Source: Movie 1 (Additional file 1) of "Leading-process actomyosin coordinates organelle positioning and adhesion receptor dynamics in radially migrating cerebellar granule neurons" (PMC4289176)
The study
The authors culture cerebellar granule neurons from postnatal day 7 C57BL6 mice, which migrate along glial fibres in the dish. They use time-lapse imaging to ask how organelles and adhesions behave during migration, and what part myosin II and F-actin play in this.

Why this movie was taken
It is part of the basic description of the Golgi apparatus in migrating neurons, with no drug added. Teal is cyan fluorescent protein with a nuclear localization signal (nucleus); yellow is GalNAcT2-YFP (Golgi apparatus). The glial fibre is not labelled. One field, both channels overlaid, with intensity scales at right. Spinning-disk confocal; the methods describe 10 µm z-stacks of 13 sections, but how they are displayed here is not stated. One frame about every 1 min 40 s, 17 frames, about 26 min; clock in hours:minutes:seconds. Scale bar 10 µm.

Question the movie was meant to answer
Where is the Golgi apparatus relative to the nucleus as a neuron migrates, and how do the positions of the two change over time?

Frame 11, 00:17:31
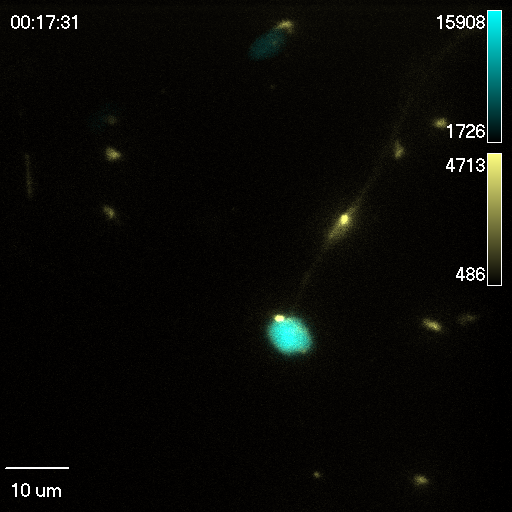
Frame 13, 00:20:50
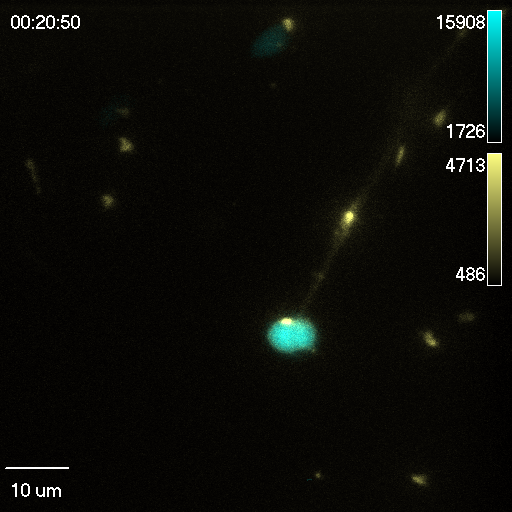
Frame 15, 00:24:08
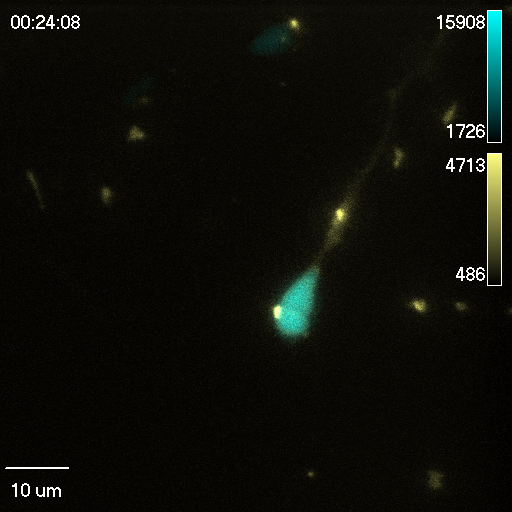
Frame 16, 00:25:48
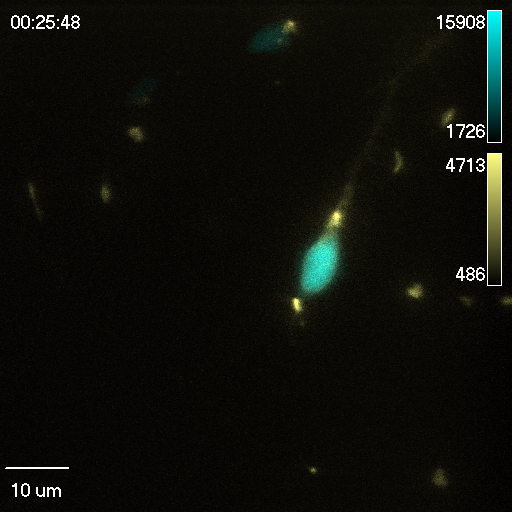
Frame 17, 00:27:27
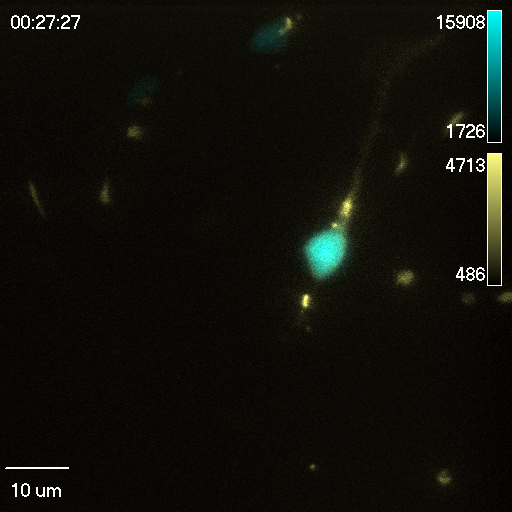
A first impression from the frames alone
The nucleus overtakes one compact Golgi element and leaves it behind, while a second Golgi element stays ahead. Seen: the adjacent GalNAcT2-YFP element touches the front-facing flank at frame 14, lies on the rear half at frame 15, trails by about 1 µm at frame 16 and by about 3 µm at frame 17. The forward element stays ahead and barely moves as the nucleus closes on it. Established: the Golgi is usually described as one compartment near the centrosome that enters the leading process before the nucleus. Inference: if both elements belong to this cell, its Golgi is split, and the nucleus can jump without the nearer part leading. The adjacent element could also be a neighbour's Golgi, or an endolysosome holding mislocalised marker.

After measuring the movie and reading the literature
Nucleus passes one of two Golgi pieces
In one migrating mouse cerebellar neuron two bright Golgi-marker spots are seen, and when the nucleus jumps forward it passes the nearer spot and leaves it behind; the paper's own figure marks both spots and shows this.

What cannot be tested comes first. There is no membrane label, second Golgi marker or centrosome label, so neither the owner nor the identity of the rear element can be proved, and no mechanism can be tested. The evidence is one nuclear jump in one neuron; none of the five other movies opened repeats it.

Within that limit the first reader saw correctly. Two bright GalNAcT2-YFP elements are present: one in the swelling of the leading process, 11 to 20 µm ahead of the nuclear centre before the jump, and one touching the nucleus. For fourteen frames the near element is level with or ahead of the nuclear centre. Then the nucleus tapers into the leading process and jumps. It advances 13.7 µm, the near element 4.0 µm, and the forward element 1.2 µm net after first slipping back. The near element goes from 1.3 µm ahead of the nuclear centre to 8.4 µm behind, and a gap of about 3 to 4 µm opens. A neighbouring nucleus moves about 1.2 µm and a dim reference spot about 3.3 µm sideways, so drift is not the cause.

The swelling very probably belongs to this cell: a faint continuous process joins it to the nuclear tip. The near element stays in contact for fifteen frames and follows the cell forward, which favours the same owner. The strand behind it after the jump is only a few units above its own halo, so a neighbour's Golgi remains possible at about 15%. "Left behind" should read "trails but follows". That the nucleus can move without the nearer piece leading holds for this one cell, if ownership is accepted. It does not contradict the two-stroke scheme, because another piece is ahead.

The source paper already shows this. Figure 1A is the same cell. Its caption names a Golgi fragment in the dilation and one in the cell body, and the last panel's arrow sits on the fragment behind the nucleus, inside the drawn trailing process. The passages read do not discuss or count it. Figures 2, S1 and S4 show the Golgi in front. Figure 2 lists more Golgi than cell bodies, which may mean several elements per cell, but that is a guess.

Related behaviour is known: Golgi behind the nucleus in about 30% of interneurons on N-cadherin, and, second-hand, independent movement of nucleus and centrosome in granule cells (original not openable). Only an explicit statement and a frequency would be new, and this movie cannot supply the frequency.

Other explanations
1. Rear piece is the Golgi of a neighbouring cell with an unlabelled nucleus (about 15%). For: yellow elements without a bright teal nucleus exist in the field; no membrane label; the strand behind the element is weak. Against: 15 frames of contact and following by 4.0 µm.
2. Rear piece is not Golgi but an endolysosome or overexpression aggregate holding the marker (about 8%). For: one marker, very bright and compact. Against: looks like the Golgi of other cells; the authors call it Golgi. Not tested.
3. Forward piece belongs to another cell (under 5%). Against: continuous yellow process to the nuclear tip, into which the nucleus tapers at frames 14-15.
4. Projection or drift artefact of the relative displacement (under 2%). Against: reference objects move too little and in another direction. Depth is not readable, so whether the nucleus passed beside or above the element is unknown.

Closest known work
Nearest opened: PMC4289176, the source paper: same cell, both fragments marked, overtaking visible in Figure 1A. Left as new: only the explicit statement and a frequency, and this movie cannot give a frequency.
PMC4522564 (opened): Golgi at the rear of the nucleus in about 30% of MGE interneurons on N-cadherin. Same: Golgi behind the nucleus. Differs: cell type, substrate, the Golgi not split into leading and trailing pieces.
PMC4245908 (opened): cites Umeshima 2007 as showing that nucleus and centrosome move independently in mouse cerebellar granule cells. The original, PMC2000450, could not be opened; that it reports the nucleus overtaking the centrosome is recalled, not verified.
PMC5331215 (opened): standard view, Golgi or centrosome first. PMC11310688 (opened): Nesprin-2 loss weakens nucleus-centrosome coupling in granule cells; no Golgi overtaking in the passages read. PMC9658458 (opened): cilium review, nothing on this in the passages read.
PMC6724882 and PMC3478636 (Golgi in migrating interneurons): not openable.

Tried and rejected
Drift as the cause: rejected with reference objects; a first reference box caught the clock text and was discarded. A clear trailing strand after the jump: tested, only weakly supported. Recurrence: not seen in 5 other movies. A neighbour in Movie 6 shows two or more Golgi elements around one nucleus, but it leaves the frame edge, is crowded, and no overtaking can be read from it, so it is not counted. Transfer of signal between pieces: not interpretable because of clipping and overlap. Eight literature searches found no paper on a split Golgi being passed by the nucleus, but three key older papers could not be opened, so absence is not shown.

